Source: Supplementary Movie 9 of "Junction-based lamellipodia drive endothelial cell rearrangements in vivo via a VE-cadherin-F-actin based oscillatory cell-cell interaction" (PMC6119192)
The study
The authors film endothelial cell-cell junctions in living, anaesthetised zebrafish embryos while blood vessels form, and test how junctional proteins and the actin cytoskeleton contribute to junction behaviour and cell rearrangement. Much of the work is on the dorsal longitudinal anastomotic vessel (DLAV), where neighbouring sprouts meet and join.

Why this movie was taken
It is the Latrunculin B (inhibitor of F-actin polymerisation) part of a drug experiment, alongside a DMSO control and a Rac1 inhibitor, each in its own movie. The embryo, about 32 h post fertilisation, expresses VE-cadherin-Venus, a fluorescent fusion of the endothelial adhesion protein VE-cadherin that marks junctions. The dose given in the methods is 150 ng/ml, started 1 h before embedding and kept on during imaging. Single panel, confocal projection of DLAV junctions, apparently in inverted contrast (dark = more signal). One stack every 60 s, 13 frames, clock 00:00 to 12:00 (min:s). No scale bar is visible in the two frames checked, and no scale is stated.

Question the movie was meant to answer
With F-actin polymerisation inhibited, how do the shape, position and VE-cadherin signal of the junctions behave over time, and do any protrusions form at them?

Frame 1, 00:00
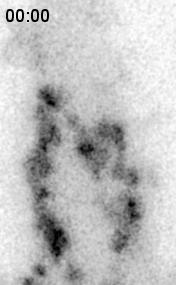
Endothelial cells of the forming DLAV are held together by VE-cadherin, which binds its counterpart on the neighbouring cell and connects through catenins to cortical F-actin. Where sprouts meet, the new contact normally expands into a ring of junction that then elongates as the cells slide over one another, turning a point contact into a continuous vessel. Actin probably serves this in two ways: branched polymerisation pushes membrane out beyond the junction, while cortical filaments anchor cadherin clusters and carry tension. Latrunculin B sequesters actin monomers, so filaments that turn over are not replaced. Dynamic protrusions should suffer first, and at a partial dose older, stable filaments may persist.

The cells have already been in drug for over an hour, so this is a treated state, not a baseline. They still hold VE-cadherin at their contacts, in two long, roughly parallel tracts around a region of low signal, partly bridged near one end, as expected of an elongated junctional loop. Along the tracts VE-cadherin is uneven, with dense clusters separated by weak, fuzzy stretches. Weakened actin anchorage could cause this, but so could immature junctions or projection blur. The faint signal fringing the tracts cannot be called protrusion until it is seen to extend or retract.

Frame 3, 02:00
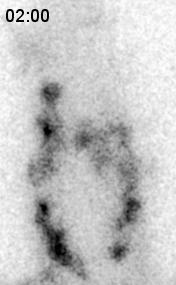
The endothelial cells keep their contact but rearrange VE-cadherin within it: the overall loop persists for two minutes while its clusters change strength and shape. The change is greatest in the bridge near one end. Its dense cluster loses about a fifth of its peak signal in the first minute, then changes little in strength but becomes more diffuse. It shifts outward, away from the loop, at 01:00 and falls partly back by 02:00. A weak link from the bridge to the neighbouring tract appears at 01:00 and is lost again at 02:00. That tract also thins midway, between a hazy segment and a stronger patch that has slid slightly along the junction.

Adhesion therefore outlasts impaired actin assembly, probably through cadherin binding between the cells and surviving filaments. Poorly anchored clusters could diffuse, disperse or be internalised; untreated junctions also remodel, and a bridge tilting out of focus would fade too. These gaps mean less detected VE-cadherin, not proven separation.

The strongest patch now continues as a faint tail, but VE-cadherin was already there as a separate spot, so joining or redistribution is as likely as protrusion. No clear extend-and-retract cycle has appeared.

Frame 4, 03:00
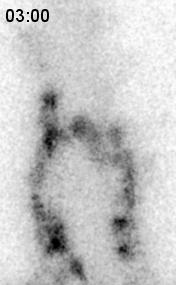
The endothelial cells re-form continuous VE-cadherin signal where it looked broken a minute ago, so those gaps were probably passing fluctuations rather than lost adhesion. The thinned tract is joined again by weak signal as its neighbouring dense patch spreads out. The bridge's cluster moves outward, away from the loop, and regains a faint link to that tract, so the bridge now arches where it had sagged.

Elsewhere, VE-cadherin changes place within the junction. On the opposite tract the dense patch fades while a cluster strengthens nearby, just inside and further along, where only faint signal lay before. Sliding, or dispersal with new clustering, could each explain this; one stack a minute cannot separate them. Weak actin anchorage would probably favour such mobility, but only the control can show whether it is excessive.

The faint tail is now a discrete cluster separated by a gap from the strong patch, which favours redistribution over a protrusion. The loop's outline is largely kept, without clear elongation.

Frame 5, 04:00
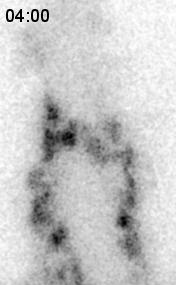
The endothelial cells concentrate VE-cadherin where the bridge meets one tract. The bridge's cluster lies closer to that tract and is much denser, with the faint link now a short, strong connection. The rest of the bridge stays diffuse, with a weak stretch behind the cluster. The cluster at the tract's free end has also moved toward the bridge, while denser patches at the loop's other end shifted slightly the opposite way, so whole-embryo drift cannot explain both.

Clusters may be coalescing as poorly anchored cadherin slides along the membrane, or residual actomyosin may be pulling them together; a change in bridge tilt could also contribute. VE-cadherin alone cannot distinguish these.

Just beyond the dense region, the same tract has nearly lost its signal, while a segment further along strengthens. On the opposite tract, one cluster intensifies as its neighbour becomes diffuse. This supports uneven redistribution rather than general loss of adhesion. The move toward the tract joins existing junctional signal, so it is not evidence of a protrusion.

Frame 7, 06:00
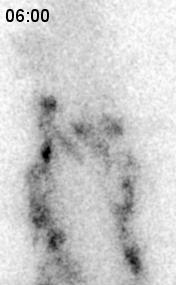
The endothelial cells do not keep the VE-cadherin concentration at the bridge. By 05:00 the dense cluster has spread into a weaker band while the adjoining tract condenses into a nearly continuous line. By 06:00 that line is reduced to one compact, very dense cluster. Cadherin may have passed from bridge to tract, but local dispersal or internalisation plus separate clustering would look the same.

At 05:00 a faint VE-cadherin arc also appears beyond the bridge, bulging away from the loop by roughly a tenth of the loop's width. It was absent at 04:00 and has largely faded by 06:00. Its outward direction and one-minute life fit a small membrane protrusion carrying new cadherin contacts, made by actin that escaped the drug. Out-of-focus membrane or a tilt of the bridge could also produce it, and VE-cadherin does not show actin.

The bridge's link to the opposite tract is lost by 05:00 and not regained at 06:00; separation, cadherin loss and tilt all remain possible. Further along, dense signal shifts away from the bridge while the clusters across the loop barely move, so this is local remodelling, not drift.

A faint streak now slants from the tract into the loop. The bridge was attached here a minute ago, so a remnant is likelier than a protrusion.

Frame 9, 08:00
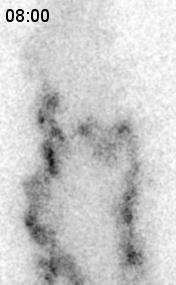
The endothelial cells keep their contact while VE-cadherin again shifts from compact clusters toward longer stretches. The very dense cluster near the former bridge lengthens along the tract at 07:00 and again at 08:00, when it is less compact. This could be cadherin spreading or new clustering beside it.

Further along that tract, the cluster nearest the loop's far end appears to shift away from the bridge, leaving a weak stretch at 07:00 that partly refills by 08:00. The segment between bows outward while the opposite tract moves much less, so the loop widens there by more than a tenth in two minutes. Drift does not explain this. Low cortical tension might allow such bending, as might pressure from a forming lumen, but neither is reported here and tissue movement could contribute.

The opposite tract becomes more continuous and faintly rejoins the bridge, so the link lost at 05:00 was not a lasting separation.

The slanting streak shortens to a compact cluster beside the tract, as a collapsing bridge remnant would; a retracting protrusion cannot be excluded. The faint arc seen beyond the bridge at 05:00 has not returned.

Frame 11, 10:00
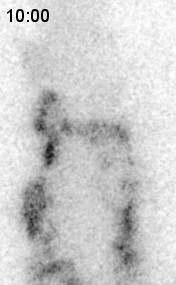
The endothelial cells reorganise the bridge into one continuous, nearly straight band of VE-cadherin. At 08:00 and 09:00 it was two clusters with diffuse signal sagging into the loop between them. By 10:00 the sag has faded to a faint remnant and the cluster nearer the dense tract lies almost against it. The bridge's total VE-cadherin signal hardly changes in this minute, so cadherin was more likely rearranged than lost. Residual actomyosin could have pulled a slack contact straight, but dispersal from the sag with clustering along a straighter edge, or tilting of the bridge, would look the same. If tilt is not the cause, the contact remains mobile within a minute despite the drug.

Along the dense tract, the main cluster shortens while a gap opens beyond it, still only faintly bridged at 10:00. The bowed segment past the gap fills into a broad, dense patch, possibly an obliquely viewed contact. The opposite tract weakens near the bridge, so its continuity at 08:00 was also temporary.

The compact cluster left by the slanting streak has merged into the tract without re-extending, which again fits a collapsed remnant. The bridge straightens along its existing outer edge and does not advance beyond it.

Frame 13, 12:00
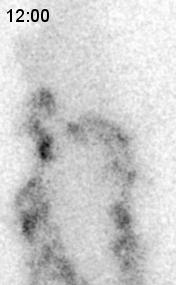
The endothelial cells do not hold the bridge straight or keep its VE-cadherin against the dense tract. By 11:00 the bridge's near cluster is separated from that tract by a gap, which persists at 12:00, and the band weakens as it bows away from the loop. Bridge cluster and tract cluster move slightly apart, so drift alone cannot explain the gap. The straightening at 10:00 was therefore not lasting tightening. Slack cortex is plausible, but tissue movement or tilt could bend the contact too.

At its other end, the bridge becomes faintly linked to the opposite tract again through weak, scattered clusters. The bowed segment disperses from a broad patch toward a paler centre with one dense spot, consistent with an obliquely viewed contact.

A short spur on the dense tract points toward the bridge at 11:00 and is gone at 12:00; remnant and brief protrusion are equally plausible. Across twelve minutes the cells retain adhesion and remodel VE-cadherin locally. The bridge's outer edge ends only about 6% of the loop's width beyond where it began, so the loop does not clearly elongate at this end, and the arc at 05:00 is the only candidate protrusion directed outward. The untreated control's contact edge advances about half its loop's width in the same time, which fits impaired actin-driven advance, though this compares one junction with one.

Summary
Endothelial cells of the forming DLAV adhere through VE-cadherin, which couples through catenins to cortical F-actin. In other work, meeting sprouts form a junctional ring [PMC8380458], and actin-driven junctional lamellipodia lay down new VE-cadherin adhesions [PMC5738342]. Here the cells, already over an hour in Latrunculin B, keep two VE-cadherin tracts partly joined by a bridge, probably the ring's end, from 00:00 to 12:00. Adhesion therefore outlasts this dose, probably through cadherin binding and surviving filaments. Within the contact, VE-cadherin keeps redistributing. The bridge sags into the loop at 00:00, arches at 03:00, concentrates against one tract at 04:00 and is fragmented by 06:00. It is two clusters with a sag at 08:00, nearly straight at 10:00, and bowed away from the loop with a gap at one end at 12:00. A faint arc bulges beyond it at 05:00 and largely fades within a minute. One tract forms a compact, dense cluster by 06:00, and a segment beyond it bows outward, widening the loop there by more than a tenth by 08:00. Gaps open and refill, so they do not prove separation.

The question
This movie, read beside the DMSO control, answers it in part. The junctions keep their overall loop, while the bridge and one tract segment change shape (00:00, 03:00, 10:00, 12:00). The bridge's outer edge ends only about 6% of the loop's width beyond its start. In the control, a broad, speckled VE-cadherin sheet more than doubles in area and its edge advances by about half its loop's width in the same twelve minutes. VE-cadherin stays patchy under the drug, and its clusters spread, condense and shift within minutes (04:00 to 08:00). Signal dims by about a fifth across the field, probably from bleaching; the control's tract fades too. The best protrusion candidate is the brief arc at 05:00; the streak at 06:00 and the spur at 11:00 could be junction remnants. This fits reduced, not necessarily abolished, actin-driven protrusion: zebrafish endothelial cells in low-dose Latrunculin B lose filopodia but still make small protrusions [PMC11841990]. It does not prove it: these are single junctions without a shared scale, VE-cadherin does not report actin, and one stack a minute could miss short protrusions.

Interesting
First, the bridge changes shape more than the long tracts and loses more VE-cadherin signal, nearly 40% against about 15 to 25% in the tracts. It may be a younger or slacker contact with less anchored cadherin. I am fairly confident of the difference, but unsure of the cause, since tilt could contribute. Faster three-dimensional imaging, laser ablation to compare recoil, and FRAP of both regions would test this.

Second, a dense VE-cadherin cluster sits on one tract near the bridge's attachment throughout. It shifts along the tract by about a quarter of the loop's width between 02:00 and 06:00, then stays at about the same place and strength to 12:00 while its surroundings rearrange. It could be a node held by stable actin. Confidence is moderate for the persistence and low for the anchoring. Imaging an F-actin reporter with VE-cadherin, and photoconverting tagged cadherin there, would show whether filaments and molecules are retained.

Third, the bowed segment stays displaced from 08:00 and resembles a small ring with a paler centre at 12:00. It could be an obliquely viewed contact, a local opening or a slack junction pushed out by a forming lumen. Confidence in the widening is moderate, in any cause low. Membrane and ZO-1 labels at higher axial resolution, followed through drug washout, could separate these.

